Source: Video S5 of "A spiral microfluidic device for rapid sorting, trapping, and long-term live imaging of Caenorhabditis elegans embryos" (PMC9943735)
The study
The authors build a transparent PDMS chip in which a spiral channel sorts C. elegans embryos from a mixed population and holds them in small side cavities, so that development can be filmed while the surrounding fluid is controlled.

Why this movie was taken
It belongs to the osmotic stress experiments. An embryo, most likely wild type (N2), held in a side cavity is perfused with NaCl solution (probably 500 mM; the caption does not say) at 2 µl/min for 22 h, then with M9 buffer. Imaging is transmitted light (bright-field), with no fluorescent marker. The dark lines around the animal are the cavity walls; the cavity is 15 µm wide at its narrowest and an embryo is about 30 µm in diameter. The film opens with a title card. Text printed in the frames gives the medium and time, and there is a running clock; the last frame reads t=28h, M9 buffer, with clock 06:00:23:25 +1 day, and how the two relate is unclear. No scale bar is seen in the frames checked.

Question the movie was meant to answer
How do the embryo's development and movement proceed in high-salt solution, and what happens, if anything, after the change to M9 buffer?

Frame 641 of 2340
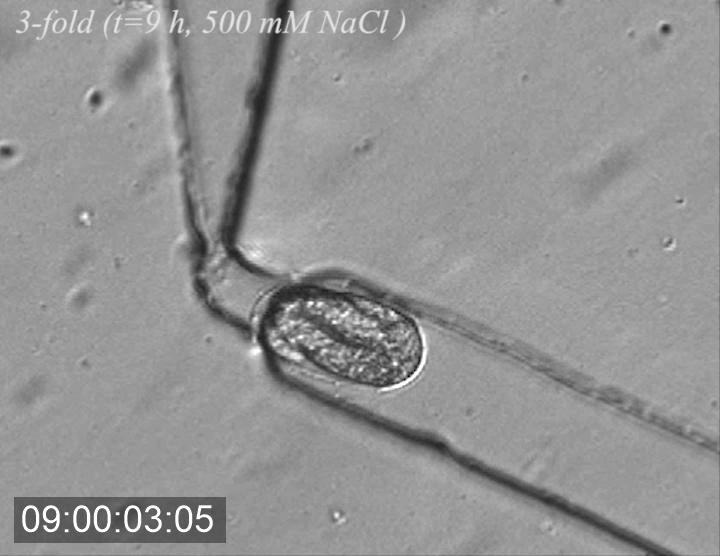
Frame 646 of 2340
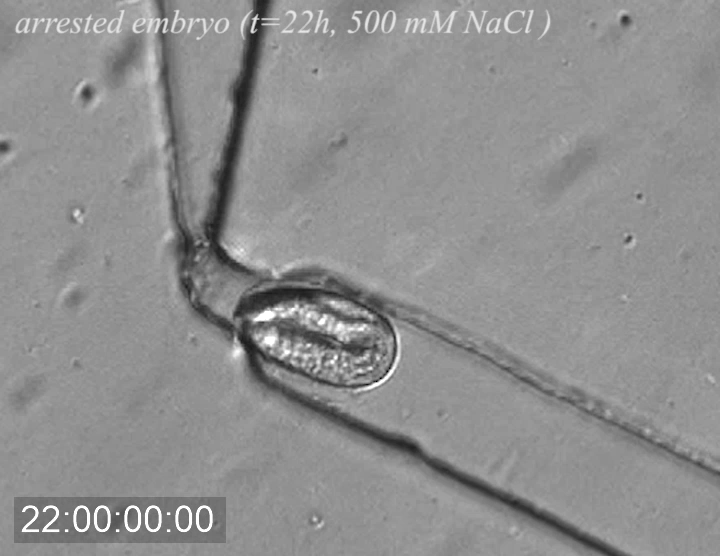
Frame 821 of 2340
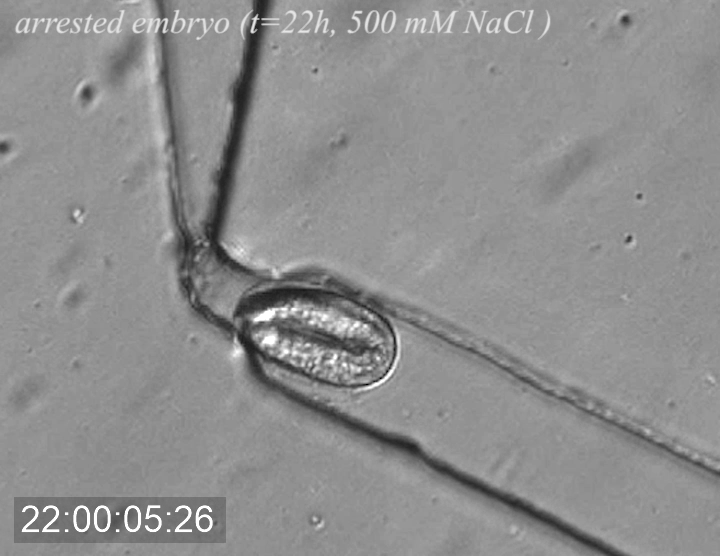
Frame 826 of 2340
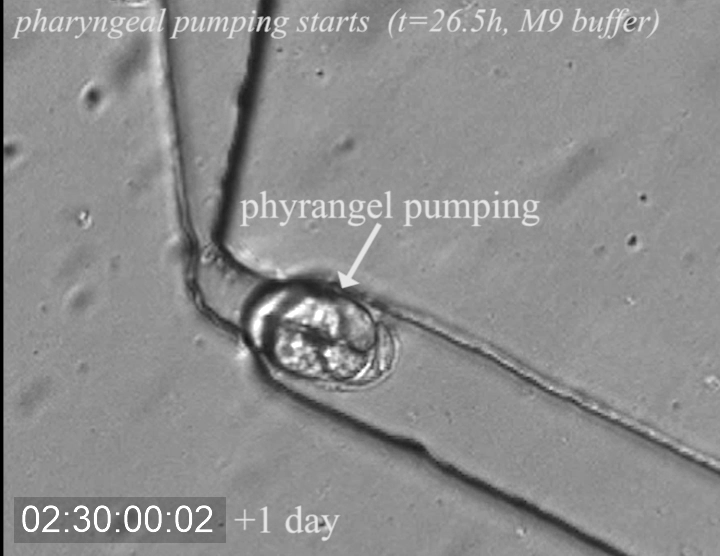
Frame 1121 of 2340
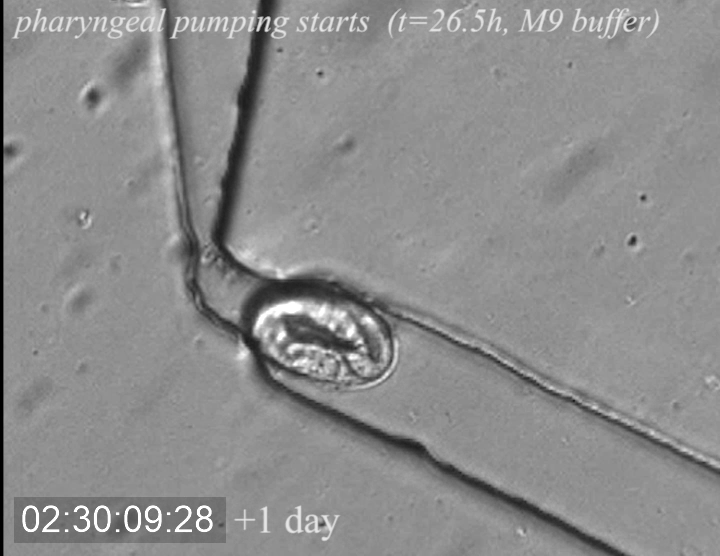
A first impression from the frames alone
Recovery after salt looks like a paused developmental schedule restarting, not a finished larva waking up. The embryo is labelled three-fold at 9 h and is still coiled and unhatched at 22 h. In M9 it takes 4.5 h to reach the labelled onset of pumping, and 6 h (label) or about 8 h (clock) to hatch. Untreated embryos need roughly several hours between three-fold and hatching, with pumping starting shortly before hatching, so the M9 period is about long enough to complete unfinished late development. Simple rehydration of a mature, paralysed larva should be faster. Inference: salt may stop the developmental timer itself around three-fold, and M9 lets it resume in order. One animal with long gaps cannot prove this.

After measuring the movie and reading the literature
Salt-stalled worm embryo recovers; restart timing unreliable
In one film, a worm embryo kept in strong salt stopped moving and stayed in its eggshell, then moved and hatched after the salt was washed away, but the film cannot tell whether its developmental clock had paused or a nearly finished larva had been made quiescent.

The timer claim needs varied times in salt, late-stage markers at the switch, and filming through it. None can be done on these files, and only one embryo was filmed in salt. The claim is therefore untested.

What is seen, in 1 of 1 salt embryo: it moves at 9 h (2.2 times background change), is close to the noise floor at 22 h (1.1 times, in a clip of about six seconds), and moves strongly and hatches in M9. Some net change remains in the 22 h clip (5.5 v 1.0), so complete stillness is not proven. Pumping was not verified at 22 h or 26.5 h, because the motion map missed the labelled pumping in Video S4.

The timing is weak. At hatching the clock says 30 h and the label 28 h; Figure 6 and the text support 28 h. Figure 6f, labelled 1320 min in salt, does not resemble the movie's 22 h clip, but by eye nearly matches frames 1001-1009 of the clip labelled 26.5 h in M9. One of the two labels is probably wrong. Figure 6g, 140 min into M9, has a changed posture; if its label holds, recovery began before the labelled 4.5 h. The text says 'within 260 min'.

The arithmetic allows a pause. In one M9 control, three-fold to hatching takes 428 min; scaled for flow this is about 5.5 h (my scaling). Recovery took 6 h. But 'three-fold' spans that whole period, the embryo still moved at 9 h, and nothing was filmed between 9 and 22 h. Brightness and posture differ between the 9 h and 22 h clips, so a frozen stage cannot be assumed.

The state itself is known. Salt and reduced insulin signalling cause quiescence with developmental arrest around hatching, needing FLP-11 (PMC9448323). Others report immobile arrest just after hatching (PMC6279808) and reversible near-suspended animation at 500 mM NaCl (PMC10996803). These favour a nearly mature, quiescent animal, although this embryo was still in its shell.

The source paper already says that development stopped at three-fold and was rescued in M9, with rates in Figure 7. What is left as new is only the idea that recovery completes a fixed remaining schedule. I give that 20%, and sleep-like quiescence of a nearly mature embryo 45%. The observation itself is ordinary and already reported.

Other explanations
Mature or nearly mature embryo in sleep-like quiescence, slow to rouse: about 45%. For: literature places the salt state around or after hatching and links it to FLP-11. Against: the labelled lag is long and this embryo is still in its shell. No maturity marker was tested.
True pause at early three-fold: about 20% (above).
Slow development rather than a stop: about 15%. For: 2-fold at 260 min v 185 min in S3 (1 embryo each, different flow). Against: stillness at 22 h.
Osmotic shrinkage or ionic paralysis with slow washout: about 10%. No volume or salt measured; not grossly shrunken by eye.
Mixed or other: about 10%.
Label or clip-order error is separate and can coexist: certain for hatching clock v label, likely for Fig. 6f v movie. It undermines interval arguments, not the recovery. Fig. 6g (140 min in M9) shows a changed posture, which would suggest recovery before 4.5 h and so speak against the reader's lag, but it inherits the doubt about Fig. 6f.

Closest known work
Nearest: PMC9943735 (source, opened): same arrest and rescue; does not separate pause from quiescence. PMC9448323 (opened): osmotic stress and reduced insulin signalling cause quiescence around hatching with developmental arrest, requiring FLP-11, citing Bayer et al. 2022 Genetics (searched for, not found, not opened); no recovery timing. PMC6279808 (opened): arrest immediately after hatching, immobile, via insulin, DAF-16, SSU-1; differs in stage. PMC10996803 (opened): >99% enter reversible near-suspended animation after hatching at 500 mM; recovery scored at 24 h only. PMC8433184 (opened): 200 mM NaCl, developmental lag. PMC1343549 (abstract only): reversible arrest of embryos in anoxia. Left as new: only the untested claim that recovery takes the unused remainder of the schedule.

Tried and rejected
Drift and splicing: shifts within clips at most 0.4 px; cuts excluded. Pumping by motion map: dropped, failed its positive control S4. Texture as a stage marker: weak; focus and medium change (wall sharpness 13-15 at 9 and 22 h, 20-24 in the 26.5 h clip), and some boxes were off-centre or contaminated by the arrow. Control motion in S3: segments merged across clips and some ratios are nan, so no rate is taken; it gives no matched stillness test for a late M9 embryo.

